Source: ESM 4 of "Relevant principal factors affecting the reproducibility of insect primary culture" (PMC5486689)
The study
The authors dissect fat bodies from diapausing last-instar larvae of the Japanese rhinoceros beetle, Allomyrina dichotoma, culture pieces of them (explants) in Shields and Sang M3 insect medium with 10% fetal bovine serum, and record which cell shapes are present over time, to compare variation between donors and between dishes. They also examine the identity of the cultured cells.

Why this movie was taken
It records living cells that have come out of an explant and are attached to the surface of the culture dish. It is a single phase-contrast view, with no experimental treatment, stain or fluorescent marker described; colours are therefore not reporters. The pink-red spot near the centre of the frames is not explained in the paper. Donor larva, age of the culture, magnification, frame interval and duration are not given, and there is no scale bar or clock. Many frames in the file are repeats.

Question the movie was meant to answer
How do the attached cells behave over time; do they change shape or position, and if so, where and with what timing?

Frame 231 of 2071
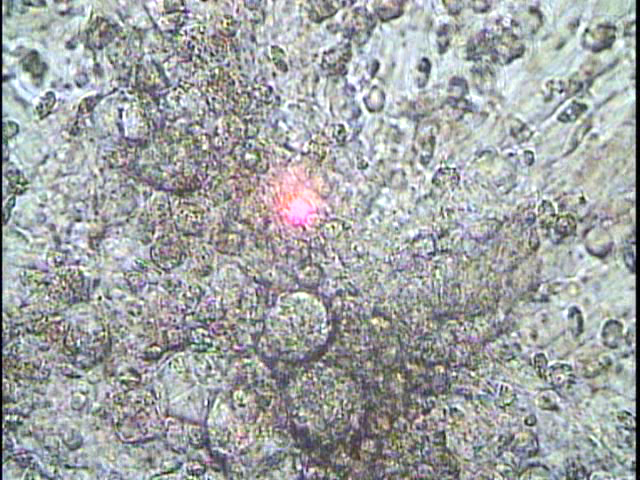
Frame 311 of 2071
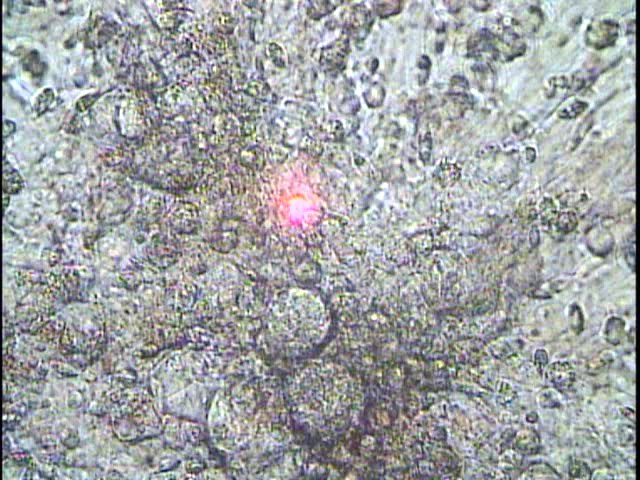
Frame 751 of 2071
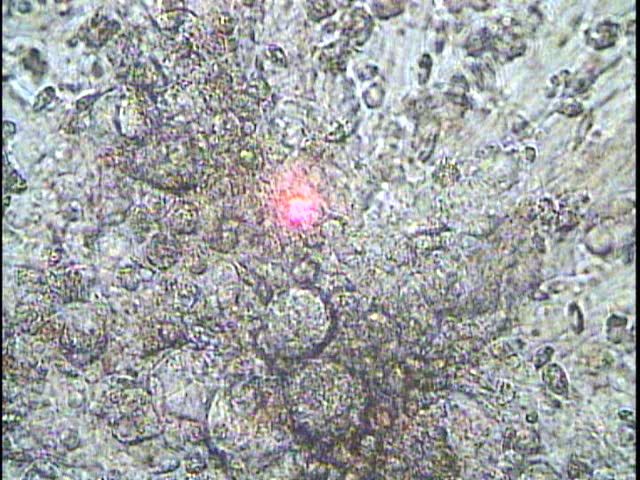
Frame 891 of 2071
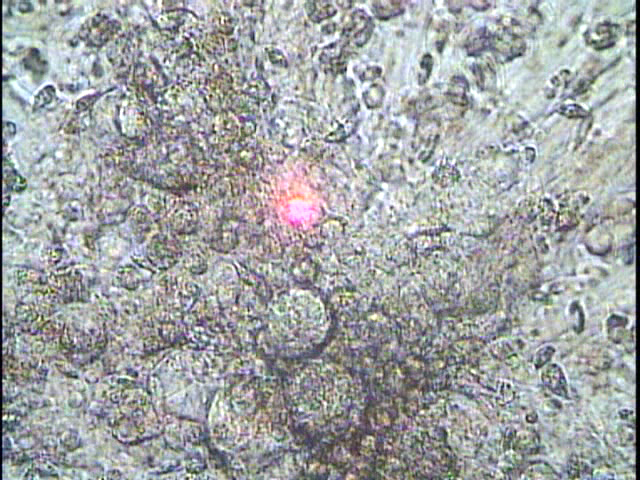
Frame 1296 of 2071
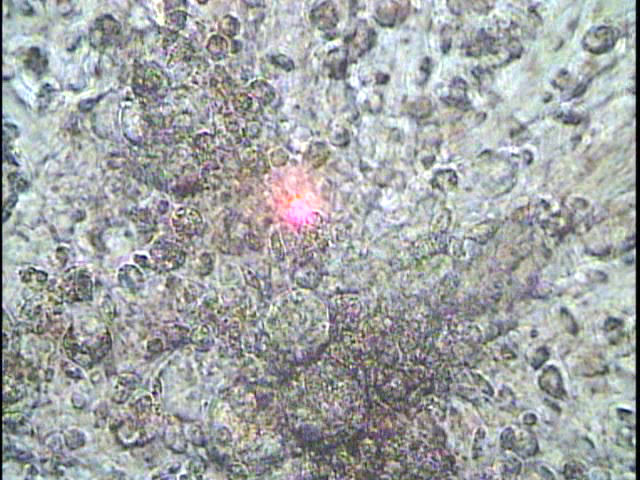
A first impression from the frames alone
Margin cells remodel slowly, and the kymograph suggests a delayed onset near the pull at frame 511. Seen: the granular cell lengthens to a teardrop and its small neighbour tilts while adjacent cells stay sharp. In the kymograph, the dark edge at the margin end of the line returns to the same level through the first pulls, then drifts steadily outward after the pull near frame 511 until it leaves the line. Established: adhesive hemocytes change shape through actin and adhesion turnover, and granulocytes of this species do so when activated (PMC4452365). Inference: repeated pulling may have loosened an adhesion or triggered polarisation, so the beat would feed back on cell shape. A chance onset is equally possible with one cell pair.

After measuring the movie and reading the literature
Beetle cells reshape gradually, starting before suspected pull
In a rhythmically twitching culture of beetle larval fat body, one round granular cell really turns into a teardrop while its small neighbour swings round, but in this one pair the change is already under way before the twitch suspected of triggering it; whether the twitching as a whole matters cannot be tested here.

First, what cannot be tested: there is no still dish, focal stack or time scale, so this movie cannot show why a cell changes shape. What follows concerns one pair of cells and seven pulls.

The culture twitches about every 150 file frames, pulling its lower right margin 8-9 pixels before it relaxes. There a round, granular cell touches a small oval one. The first reader saw the first become a teardrop and the second tilt, and suspected the pull near frame 511.

The reshaping is real in this pair. In averages of the resting phases, the granular cell goes from round to oval to a teardrop with a tail, and its neighbour swings from upright to oblique. Its edges move 14-17 pixels while still regions shift by less than one.

The suspected trigger is not supported. Two of three measures start earlier: the small cell changes most between frames 306-337 and 425-456, and the granular cell's right edge begins to move near frame 300. The third, its top edge, counts against this: its main bend is at 510-530, although it is already speeding up in the rest before. The granular cell's largest change between rests also spans that pull. Yet there is no distinctive jump: the top edge moves 2.98 pixels across it, where 2.90 is expected, and the right edge's small excess is matched at other pulls. The pull is of ordinary size.

Other places change too. Of 10-13 separate changing regions, only 2-3, including this pair, peak in the interval with that pull, and the field changes by a steady amount from rest to rest.

The simplest reading is gradual reshaping of adherent, hemocyte-like cells, already under way before pull 510. Cell identity and mechanism are inferred, and part of the swing may be rolling in depth. A cumulative effect of many pulls stays open: the right edge retreats slightly more than expected in 6 of 7 pull periods, though part of that is measuring bias. Stretch does alter Drosophila cell shape (PMC3236745).

The paper reports the beat as 'rhythmical peristalsis' and cell migration; the passages read do not mention this reshaping. All four figures were opened; Fig. 2a shows that teardrop cells are ordinary here. Reshaping of granular hemocytes is already described in live cricket cultures (PMC6889498) and in this species after infection (PMC4452365).

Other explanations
1. The pull near 511 loosened an adhesion or triggered polarisation: about 5%. For: top-edge hinge 510-530 and the granular cell's largest interval change. Against: small cell and right edge start earlier; no distinctive jump; ordinary pull.
2. Cumulative effect of many pulls (would fit a gradual onset; not exclusive of the best explanation): about 10%. For: right-edge excess in the retreat direction in 6 of 7 gaps; stretch alters Drosophila S2R+ cell shape (PMC3236745). Against: inconsistent in the top edge; static-patch bias explains part. Untestable without still dishes.
3. Rolling, tilting or depth shift contributing to the appearance: 15-20%, not exclusive. For: one focal plane; the small cell's swing could be rotation. Against: neighbours stay sharp; a tail appears beyond the old outline; the teardrop is visible at other focus settings, though shorter and rounder by 1501-1601.
4. Drift, focus or compression artefact: below 3%.
5. One cell of the pair pushes the other: cannot tell; the small cell's largest change is one interval earlier, n = 1.

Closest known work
Nearest: PMC6889498 (opened at passages): live cricket hemocyte cultures; most unstimulated hemocytes 'actively moving', granulocytes go from round/oval to irregular outlines after stimulation. Same: cultured granular hemocytes move and reshape. Differs: species, stimulus, no contracting tissue.
PMC4452365 (opened at passages): same species; granulocytes form amoeba-, lobopodia- and fan-like shapes after pathogen exposure. Differs: immune trigger, not a teardrop, no beat. It supports the first reader's citation in part only.
PMC3236745 (opened at passages): static stretch changes Drosophila S2R+ cell shape. Differs: cell line, imposed static stretch.
PMC3321044 (opened at passages): cultured Bombyx fat body transcriptome; nothing on motility or contraction in the passages found.
Left as new: only the incidental detail that one such change is visible in this beating culture. No new principle.

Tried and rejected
Could not be run: comparison with non-beating or beat-blocked dishes, focal stack, real time scale. Free edge detection jumped between edges; replaced with a continuity-constrained track, unreliable for the right edge in 275-337 and the top edge in 730-792. Hinge for the right edge repeated without 275-337: 310 became 300. Segmentation of the granular cell failed, and that of the small cell merged with its neighbour, so no length, area, aspect ratio or angle is reported; the tilt is judged by eye on averaged images. Sigmoid-plus-step rejected after placebo pulls; injected steps were recovered exactly, which only shows additivity. The patch counts of a check (74 overlapping patches; 9 peak in interval 4) were replaced by separate regions, which may still hold several cells each. After frame 1150 focus and lighting change, so that part was only looked at. Only every fourth frame was decoded.

